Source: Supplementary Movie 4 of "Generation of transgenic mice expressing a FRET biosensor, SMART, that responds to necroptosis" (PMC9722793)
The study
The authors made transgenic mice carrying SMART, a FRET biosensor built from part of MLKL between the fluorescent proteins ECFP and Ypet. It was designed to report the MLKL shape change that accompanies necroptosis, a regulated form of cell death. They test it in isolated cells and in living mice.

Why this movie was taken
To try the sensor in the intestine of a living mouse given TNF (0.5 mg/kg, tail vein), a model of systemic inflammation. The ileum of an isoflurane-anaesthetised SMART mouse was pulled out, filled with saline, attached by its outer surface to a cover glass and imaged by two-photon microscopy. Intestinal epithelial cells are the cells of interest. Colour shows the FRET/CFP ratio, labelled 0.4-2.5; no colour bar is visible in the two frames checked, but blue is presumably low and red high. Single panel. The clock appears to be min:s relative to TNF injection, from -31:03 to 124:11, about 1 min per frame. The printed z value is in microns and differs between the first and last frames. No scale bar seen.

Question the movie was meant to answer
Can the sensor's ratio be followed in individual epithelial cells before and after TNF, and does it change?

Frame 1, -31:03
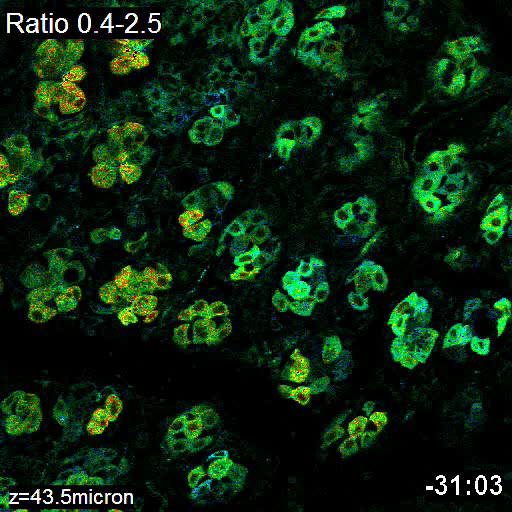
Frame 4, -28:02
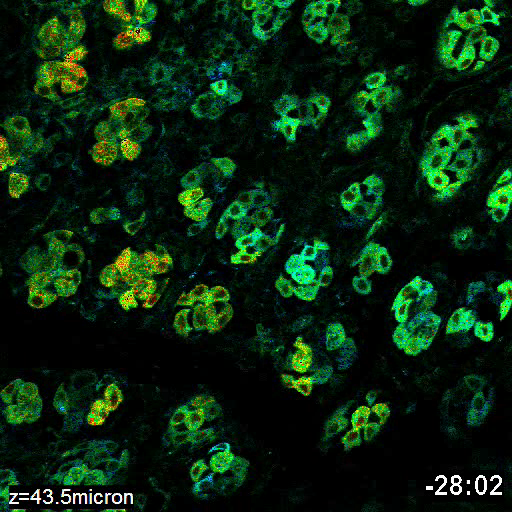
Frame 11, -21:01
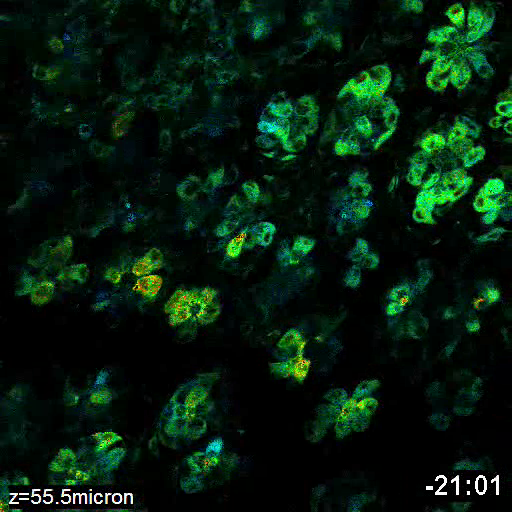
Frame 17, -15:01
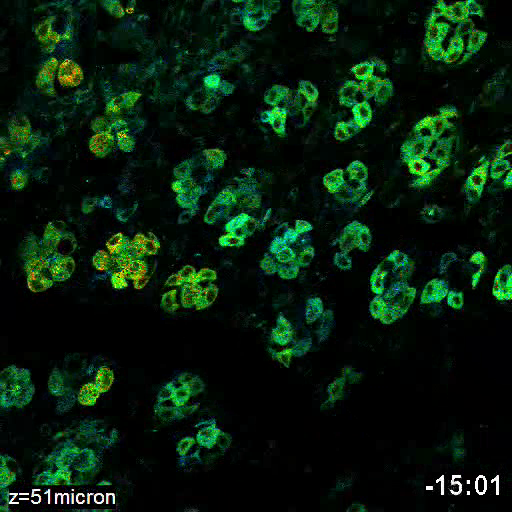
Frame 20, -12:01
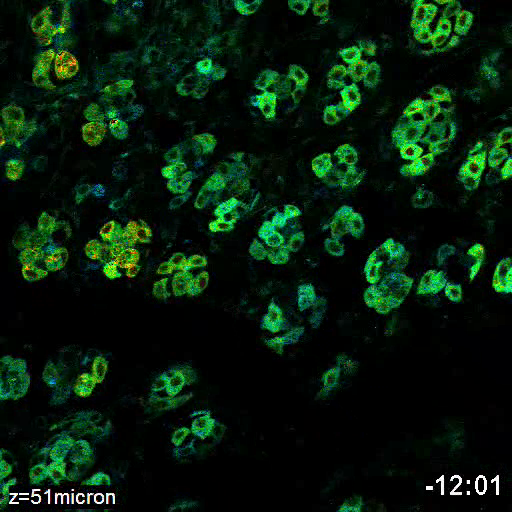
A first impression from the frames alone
A cell already slightly high before TNF becomes one of the first and strongest responders, and does not visibly lyse. Seen: the lower-margin cell is slightly higher than its crypt neighbours before TNF and soon after injection. It begins to stand out at about 31 min, is clearly high at 39-49 min and stays high while it can be followed. A compact, very high-ratio cell sits at the corresponding margin at about 106-119 min, but continuity across the section change near 98 min is not proven. Inference: small baseline differences may mark cells primed for an MLKL-like change, for example by RIPK3 level or Paneth identity. A state lasting tens of minutes without rupture would suggest sublethal or ESCRT-III-buffered MLKL activity. Alternatively, the cell may simply have more sensor, or a different response to the local environment.

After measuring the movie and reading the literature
One gut cell's sensor rises early, doesn't burst
In a living mouse gut, one crypt cell whose cell-death sensor already read slightly high before TNF later read much higher without visibly bursting, but in only 1 of 15 crypts did the patch that started highest gain the most (and not in this cell's crypt), and the authors had already marked this cell in a figure.

The tests that would decide the cause cannot be run: this paper has no ileum movie with vehicle, with ligation alone, or without RIPK3 or MLKL. What follows concerns one cell in one mouse.

The cell is real. At the lower margin of the large right-hand crypt, a bright ring-shaped cell can be recognised from the first frame to about 99 min after TNF. Before TNF it reads slightly above its crypt (0.54-0.56 against 0.48-0.49 on a 0-1 hue scale), except in one deeper section. Later it reaches about 0.8 while the crypt reaches 0.6. It keeps most of its brightness relative to its neighbours, whereas rupturing macrophages in Movie 1 lose theirs within about 20 min of the ratio peak. The compact late cell is probably the same one.

Being 'first' is not established. The jump at 36 min falls on a refocus. Sections matched by shape still rise, from 0.57 at 27 min to 0.68-0.72 at 37-40 min, so part of it is genuine, and only 5 of 15 crypts jumped noticeably at that minute. Left-hand tissue had already risen by 31 min.

Priming fails when counted. The patch highest at baseline was the top gainer in 1 of 15 crypts, and not in this one; baseline and gain were positively related in 2 of 15, this crypt included. Neither kidney movie shows the link. An apparent opposite rule, high patches gaining least, should not be believed either: in the six right-hand crypts together the relation is zero. Baseline rank is stable, as in untreated kidney.

Nor is the rise clearly due to TNF. Eleven of 15 crypts were drifting up before injection, this one at the same rate as later. Left-hand tissue fell, rose and fell again, and late in the movie the whole field rises. These changes suit local physiology or optics, but I have not shown which. Against that account, this cell's excess over its neighbours grew about threefold and remains unexplained.

The paper anticipates most of this. Supplementary Fig. 2c points an arrowhead at this cell at 50-70 min and circles its crypt at 110 min as 'possibly due to ischemia'. Reviewers were told that ligation raised the ratio in many cells and results were inconsistent. Delay between sensor rise and rupture, affected by an ESCRT-III component, was known for this sensor in culture.

What is new is one cell's small head start and its persistence. RIPK3, Paneth identity, MLKL and ESCRT-III remain untested.

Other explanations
(a) Real TNF-driven RIPK3/MLKL activation in a few cells, not yet lysed: about 20%. For: a single cell stands out, sustained, section-matched; authors' arrowheads; sensor also binds RIPK3. Against: drift before TNF in 11 of 15 crypts; few pRIPK3-positive epithelial cells, with the one arrowed example on a villus; authors call results inconsistent. Missing test: vehicle and knockout.
(b) Priming by RIPK3 level or Paneth identity: about 5%. For: rho 0.44 in this crypt. Against: 1 of 15 crypts, 0 of 2 kidney movies; resting Paneth cells have low RIPK3. Cell type not identifiable. Missing test: staining.
(c) Mainly optical (section, depth, brightness-dependent ratio): about 10%. For: jump at refocus, cell 1.5x brighter, offset vanishes in a deeper section. Against: section-matched rise, continued rise at constant z, non-uniform jump. Missing test: raw CFP and FRET channels and z-stacks.
(d) Other or unknown local physiology in that cell: about 5%.
(e) ESCRT-III buffering is a sub-case of (a) and untested; not lysing within about 65 min of the jump does not require it.

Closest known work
Nearest: PMC9722793 (opened; source), same movie and same cell under an arrowhead; it lacks only the baseline offset and the lysis observation.
PMC6203740 (opened passages): SMART in L929 cells; interval from FRET rise to burst measured and changed by Chmp4b knockdown; burst and sustained HMGB1 release. Same idea of delay before rupture; differs in being cultured cells with a defined necroptotic stimulus.
PMC7305196 (opened passages): pMLKL must pass a membrane threshold before epithelial lysis, hours later; human cell lines.
PMC11250867 (opened passages): ileal RIPK3 high in progenitors and low in Paneth cells; TNF alters intestinal RIPK3; fixed tissue at 9 h.
PMC4855677 (opened passages): Paneth loss partly RIPK3-dependent after Tak1 deletion.
PMC6155010 (title and opening only): two-photon imaging of Paneth cells.
PMC5443414 could not be opened.
Left as new: one cell's small pre-TNF offset and its persistence without visible lysis; an n = 1 detail.

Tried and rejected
Section change as the whole explanation: rejected by section-matched frames. A uniform optical step at refocus: rejected, 5 of 15 crypts jumped by more than 0.03. Brightness as the cause of baseline persistence: rejected, partial r 0.38. Loss of signal from lysis: not found, while Movie 1 shows it. Reverse priming (high cells gain least) as a general rule: dropped, because it is absent in the right-hand crypts with the target included. Limits: patches on an 11-pixel grid stand in for cells and are not independent, so p-values are optimistic; the crypt above, with the paper's other arrowhead, could not be registered before TNF; hue is quantised and compressed.

